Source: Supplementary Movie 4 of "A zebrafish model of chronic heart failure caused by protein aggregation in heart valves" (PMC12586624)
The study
The authors made a transgenic zebrafish line, called tomato, in the transparent casper background. Its transgene uses a roughly 5 kb tph2 promoter, chosen for serotonergic neurons, to drive the red fluorescent protein DsRed, flanked by loxP sites with ChR2-YFP downstream. They compare the hearts of tomato fish with those of wild-type fish lacking DsRed.

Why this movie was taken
It is one of four movies of the heart at 14 days post-fertilization (dpf): wild type in brightfield (Movie 1) and RFP fluorescence (Movie 2), tomato in brightfield (Movie 3) and RFP fluorescence (this one). Single panel, tomato fish, red fluorescence channel; red may be DsRed or background/autofluorescence, which this movie alone cannot separate. The round field suggests recording through an eyepiece (unsure). There are no labels, clock or scale bar; frame interval, magnification and orientation are not stated. 274 frames.

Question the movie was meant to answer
Is there red fluorescence in the heart region of a tomato fish at 14 dpf, and if so, where?

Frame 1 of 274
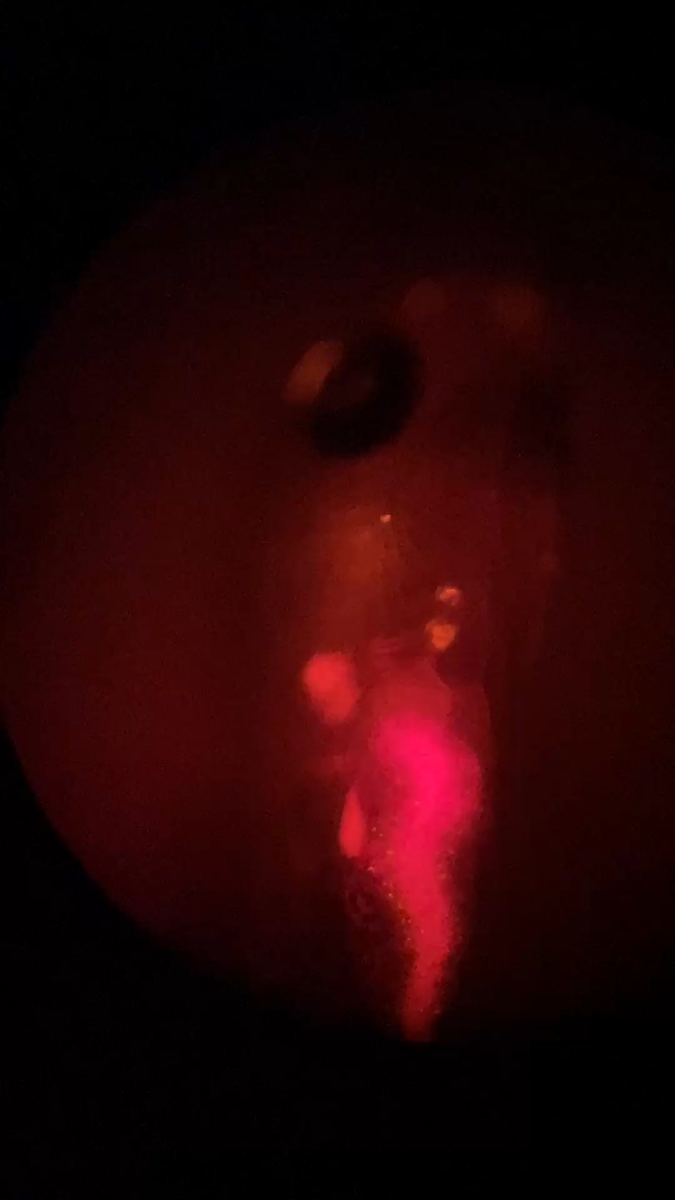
The subject is the heart of a 14 dpf zebrafish: blood returns through the sinus venosus to the atrium, passes to the muscular ventricle, and is ejected through the bulbus arteriosus to the gills. In zebrafish larvae the chambers contract in sequence, about three times per second at 5-7 dpf [PMC11413934]. The casper background removes most body pigment, so internal organs can be seen, while retinal pigment keeps the eyes dark. The experiment asks whether a tph2 promoter fragment, chosen for serotonergic neurons, also drives DsRed in the heart.

Red fluorescence already comes from two small patches in the throat, one behind the other, just in front of the gut. In the brightfield movie of a tomato fish in a similar pose, the heart lies at this place relative to the eyes, so the patches probably belong to its outflow end and ventricle; one frame cannot show the beat.

A larger rounded body farther to the side, a teardrop behind it and the long, speckled gut glow more strongly. The wild-type fish, which lacks DsRed, also has a bright gut and a similar compact body dorsal to its heart, so those signals are probably autofluorescence; I cannot identify the compact body.

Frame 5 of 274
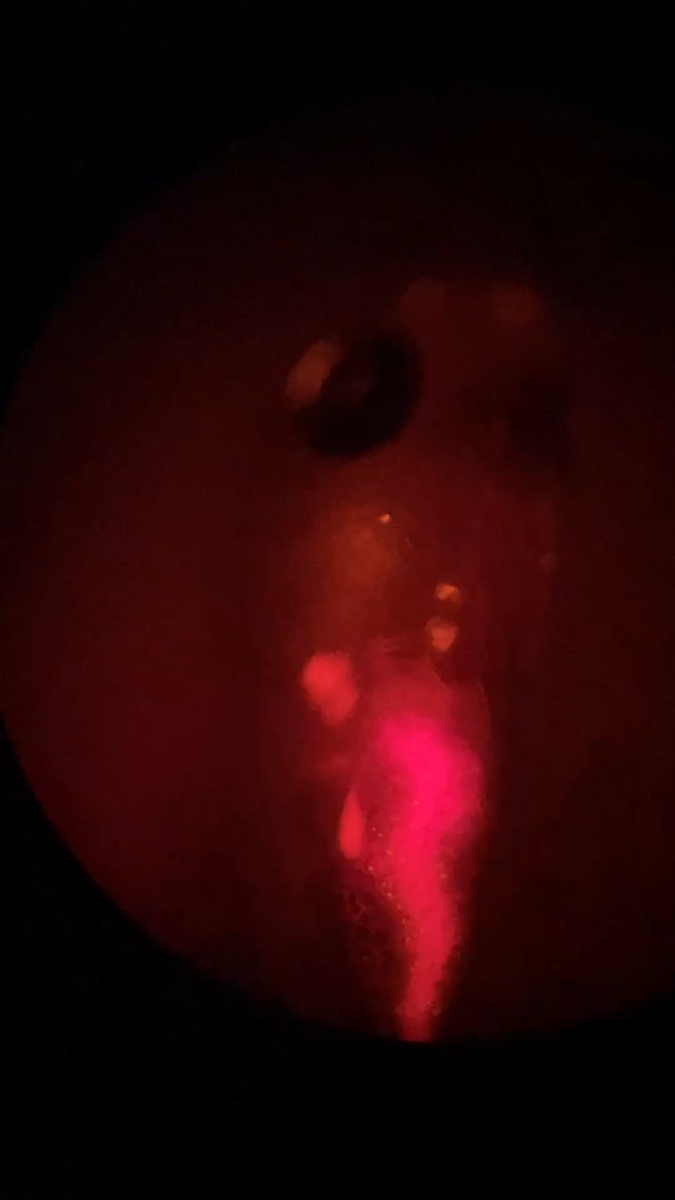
The heart beats once over these five frames. The rear of the two small patches, probably the ventricle, is large at first, shrinks by about a third by frame 4 and starts to refill at frame 5. As it shrinks, the front patch shifts toward the head and changes outline. That is the order expected when the ventricle empties forward into the outflow tract, whose bulbus is a passive elastic chamber in fish [PMC8596013]. The front patch may therefore be the bulbus or the valve at its base.

The compact body to the side keeps its size and outline through this contraction, which argues against its being a heart chamber. The teardrop and gut also hold their shape, as expected because gut contraction waves in larval zebrafish usually take seconds to pass. The gut looks somewhat more intense, probably a camera adjustment; DsRed matures far too slowly to add signal between frames. The source of the heart's red signal remains open.

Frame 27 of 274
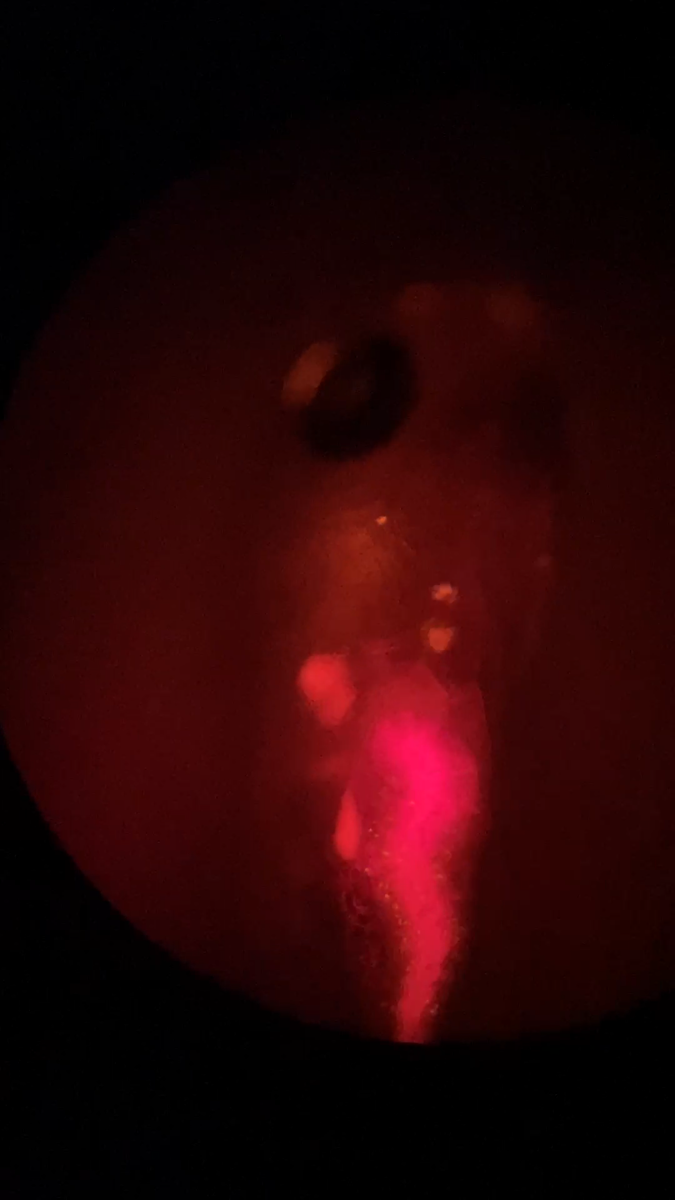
The heart completes about four beats in these 22 frames. The rear patch, probably the ventricle, is smallest near frames 10, 15, 21 and 26, about every five to six frames, and the front patch jumps toward the head each time it empties. Refilling is slower than emptying, so each cycle looks like a brief contraction followed by a longer relaxation.

The frame rate is not stated. At 30 frames per second this rhythm would be about 5.6 beats per second, well above the roughly three per second reported for larvae at 5-7 dpf [PMC11413934], so the recording is probably slower than that, although a fast heart cannot be excluded.

The compact body to the side does not pulse. Its displacement is shared by the eye and teardrop, so the whole fish shifted slightly. The teardrop keeps its smooth form. It lies about where the front of the swim bladder lies in the tomato brightfield movie, so glow reflected from that bladder is one possibility and the gallbladder another. The gut shows no travelling constriction.

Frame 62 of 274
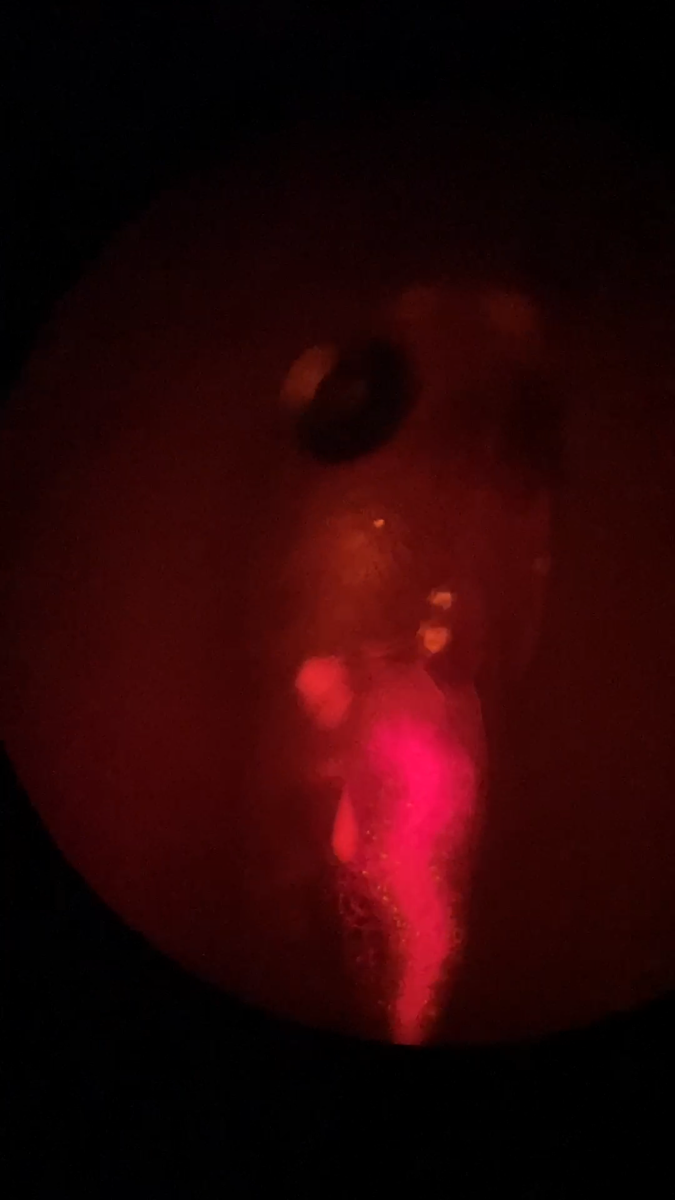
The heart keeps a steady rhythm, with about six beats in these 35 frames. The rear patch repeatedly narrows by about a third of its area and then widens again, while the front patch shifts forward with each contraction. This repeated filling and emptying identifies the pair as heart tissue far better than position alone.

The glowing rear patch is smaller than the blood-filled ventricle seen in the tomato brightfield movie, scaled to the eye. The signal may therefore come from only part of the chamber, perhaps near a valve, or blur may hide its fainter edges.

The compact body to the side looks a little two-lobed but does not change with the beat, and it drifts together with the eye and teardrop, so that displacement belongs to the whole fish. The teardrop neither empties nor narrows and the gut shows no travelling constriction. Rhythmic motion shows that the patches are cardiac; it does not show that their light is DsRed.

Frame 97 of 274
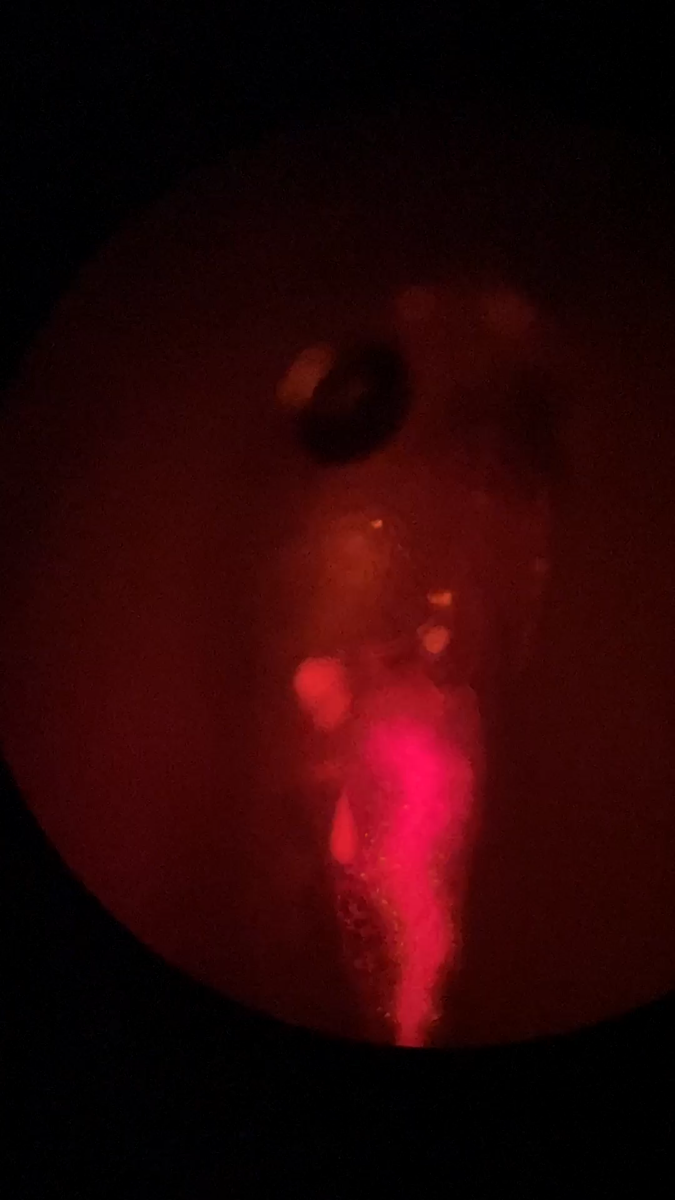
The heart beats about six more times at the same rate, one beat per five to six frames. The presumed ventricle is smallest near frames 65, 71, 76, 81, 87 and 92, and at each contraction the front patch moves toward the head, consistent with blood being pushed into the outflow tract.

A dim region behind the ventricle, next to the front of the gut, also brightens and dims at this rhythm. The atrium lies there in the brightfield movie, so it is the likely source. It dims as the ventricle empties, perhaps because blood filling the atrium absorbs the gut's glow, but atrial DsRed moving in and out of view is also possible.

The compact body keeps its broad front lobe and narrower rear lobe throughout, as a fixed, non-pumping structure would. The teardrop keeps its volume and the gut shows no travelling constriction. The net-like tissue just behind the teardrop resembles the textured highlights on the swim bladder in the brightfield movie, and probably marks its surface. The patches look different at the end because the ventricle is nearly empty, not because expression changed.

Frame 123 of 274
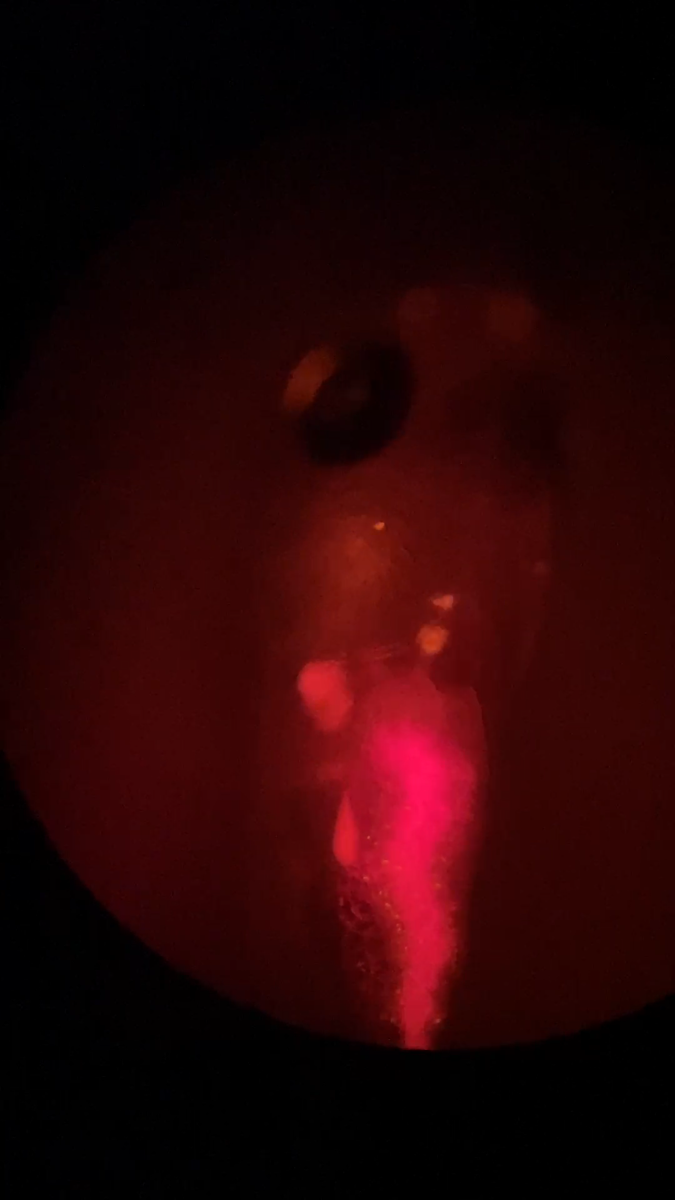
The heart completes about five beats in these 26 frames, with no pause or skipped beat. The presumed ventricle contracts near frames 98, 103, 108, 114 and 119 and is full again at frame 123. The patch is brightest when widest and dimmest just after it empties. That brightness change follows the beat, so it reflects the tissue moving, thickening or changing depth rather than gain or loss of fluorophore.

A thin, pale band runs from the front edge of the compact body toward the heart. It could be the cleithrum, the shoulder-girdle bone behind the gill chamber, or the rear margin of the gill cover; either would fit a heart lying at the throat, though I cannot identify it securely.

The compact body again shows no cycle of its own. The teardrop does not empty, and the gut shows no travelling constriction. The red signal stays in the same organs, leaving DsRed and autofluorescence unseparated.

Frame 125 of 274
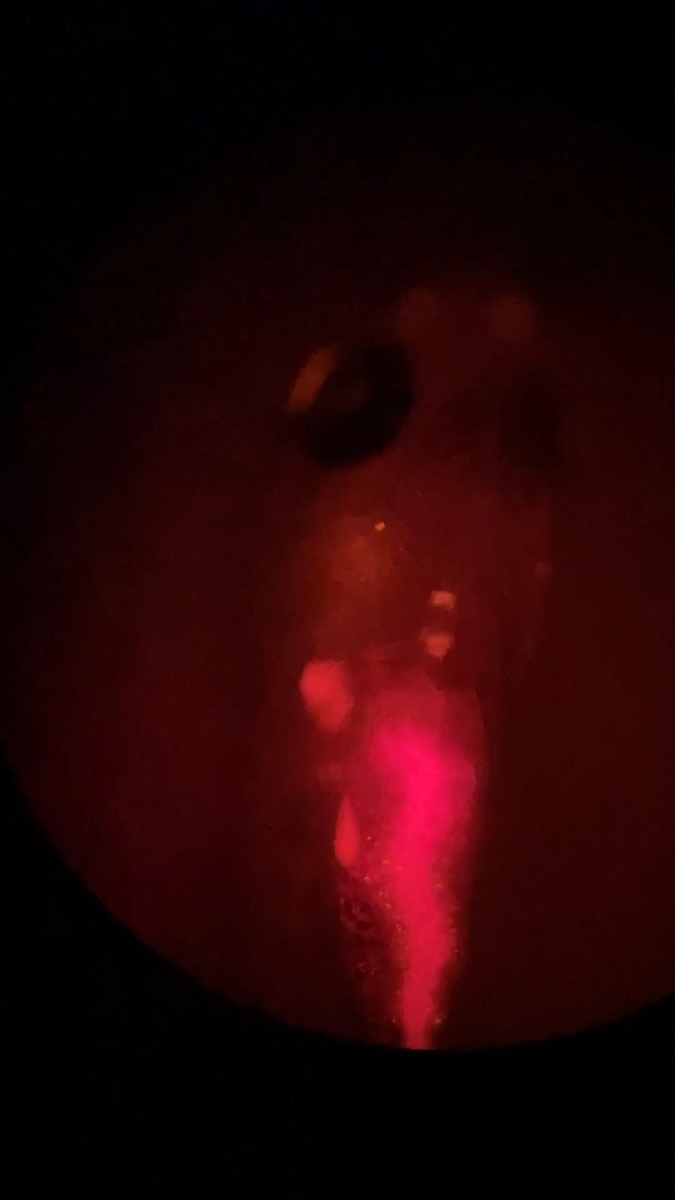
The ventricle contracts between these frames. The rear patch is full at frame 123 and about a third smaller at frame 125, and the front patch has moved toward the head, so the two sit farther apart and look reshaped. Emptying takes only about two frames, while refilling takes about three; that asymmetry fits a quick systole followed by slower relaxation. Rigid structures could not change size and spacing like this.

The compact body to the side does not shrink with the contraction beyond its ordinary variation, and the teardrop and gut stay almost unchanged. The band between the compact body and the heart fades and the rim of the near eye, probably its lens, looks narrower. The whole field dims at the same moment, so a fall in illumination or exposure explains these better than gill-cover or eye movement. The source of the red signal remains unresolved.

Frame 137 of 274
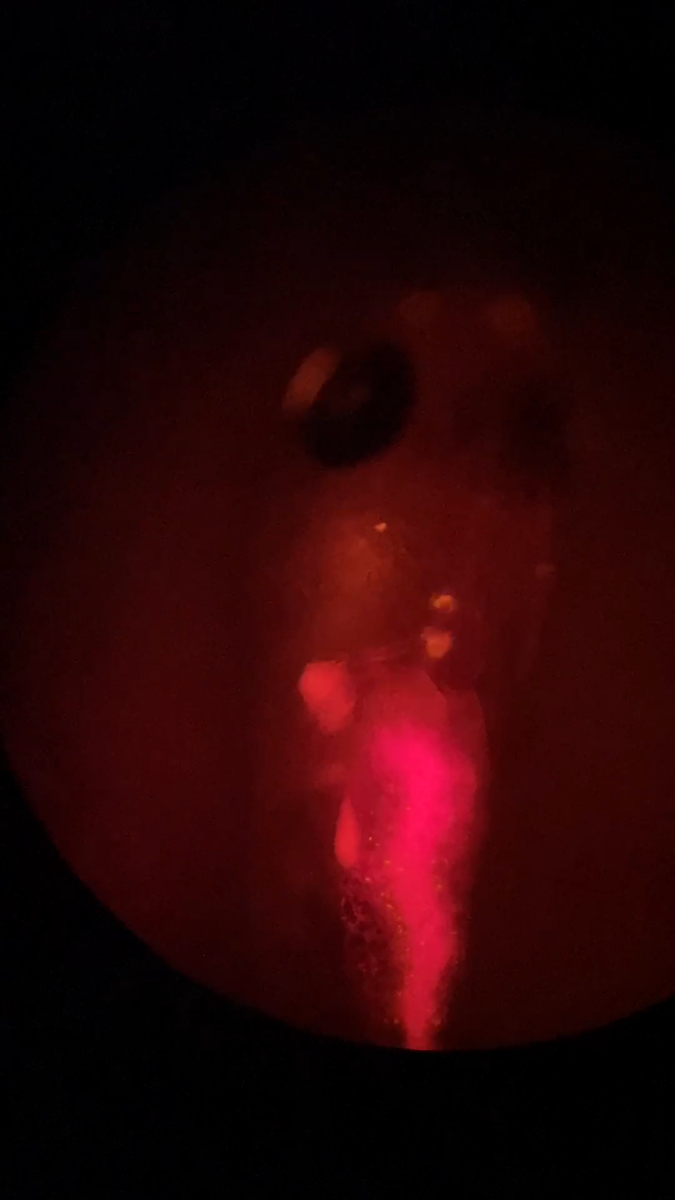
The heart refills and beats about twice more. The presumed ventricle widens after its contraction at frame 125, contracts again near frames 130 and 136, and is starting to fill at frame 137. The rhythm is unaffected by the temporary dimming of the field, so that dimming came from the light or camera rather than from the animal.

The band in front of the compact body and the bright rim of the near eye recover as the light returns. The compact body's rear lobe looks slightly fuller at the end, but it follows no cardiac cycle.

A faint patch between the compact body and the teardrop is easier to see; it is too diffuse to identify. The teardrop keeps its volume and the gut shows no travelling constriction. The signal's source remains unresolved.

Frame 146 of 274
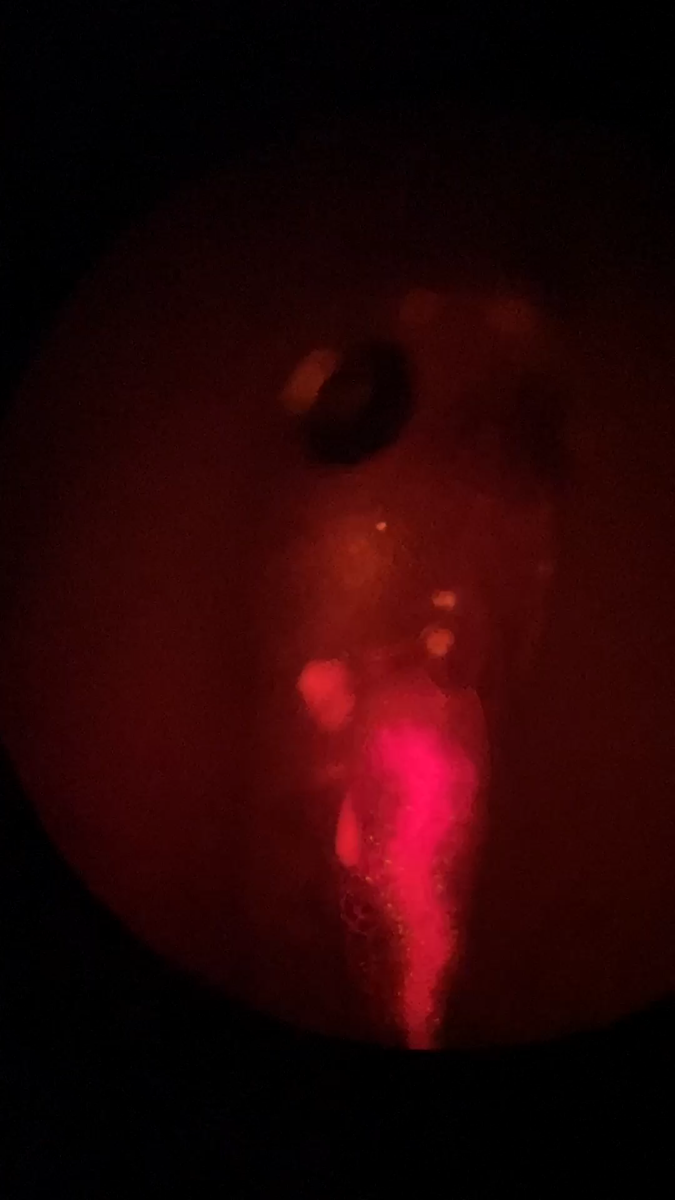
The heart beats about twice, with the presumed ventricle emptying near frames 141 and 146. The interval ends at peak contraction, so the rear patch is small and dim in the last frame; this is a phase of the beat and not loss of signal.

The compact body's small edge changes do not follow that rhythm. The teardrop keeps its volume, and the gut shows no travelling constriction. The rear gut and the net-like tissue do dim at the end, and this is not part of the beat. They lie near the dimmer edge of the field and fade together, so illumination or exposure is more likely than gut narrowing or loss of fluorophore.

The gut signal remains a continuous mass with specks along its margin. A wild-type fish lacking DsRed shows a similarly bright gut and similar specks, so most of the gut signal is probably autofluorescence. The moving heart patches have no such bright counterpart in the wild-type movie, although that fish lies at a different angle.

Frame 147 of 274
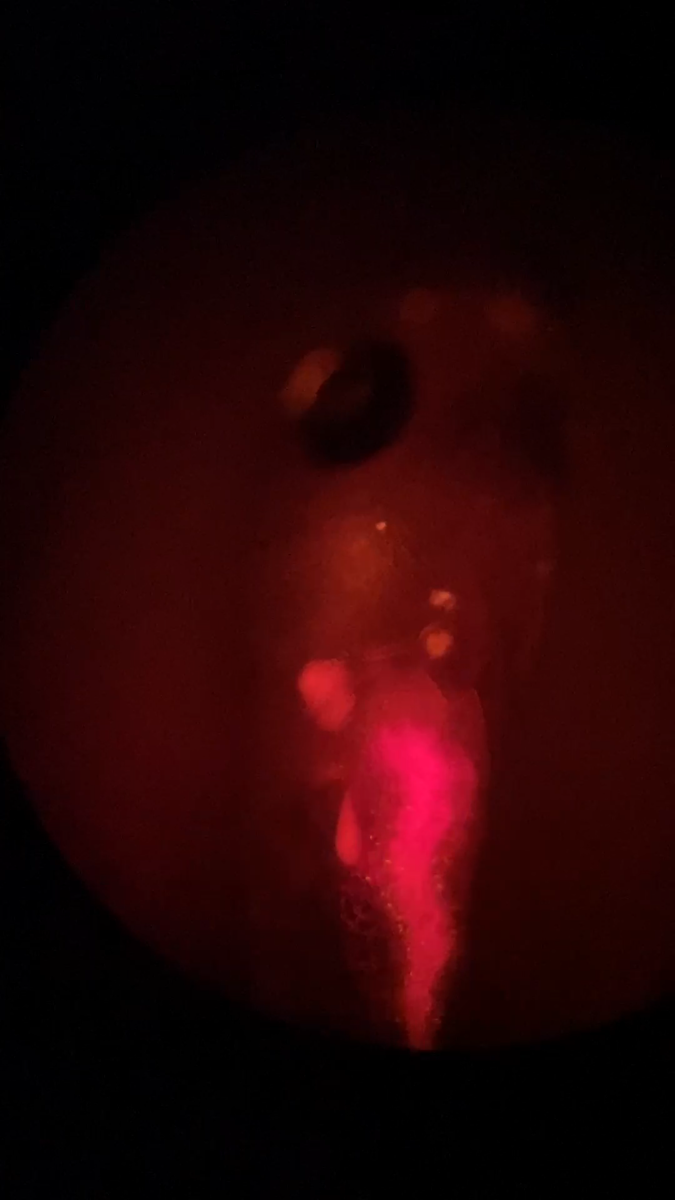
The ventricle is near its smallest, at the turn from contraction to refilling. The rear patch hardly changes in area over this single step, while the front patch moves slightly farther toward the head. This fits an outflow tract still receiving the ejected blood just as the ventricle finishes emptying, although one step cannot establish the delay.

The compact body and teardrop keep their size. The brightest part of the gut has a slightly different edge and the specks along its margin look a little crisper; smooth muscle could not noticeably reshape the gut so quickly, so focus or image processing is more likely than contraction. The red signal keeps the same anatomical distribution, which leaves DsRed and autofluorescence unseparated.

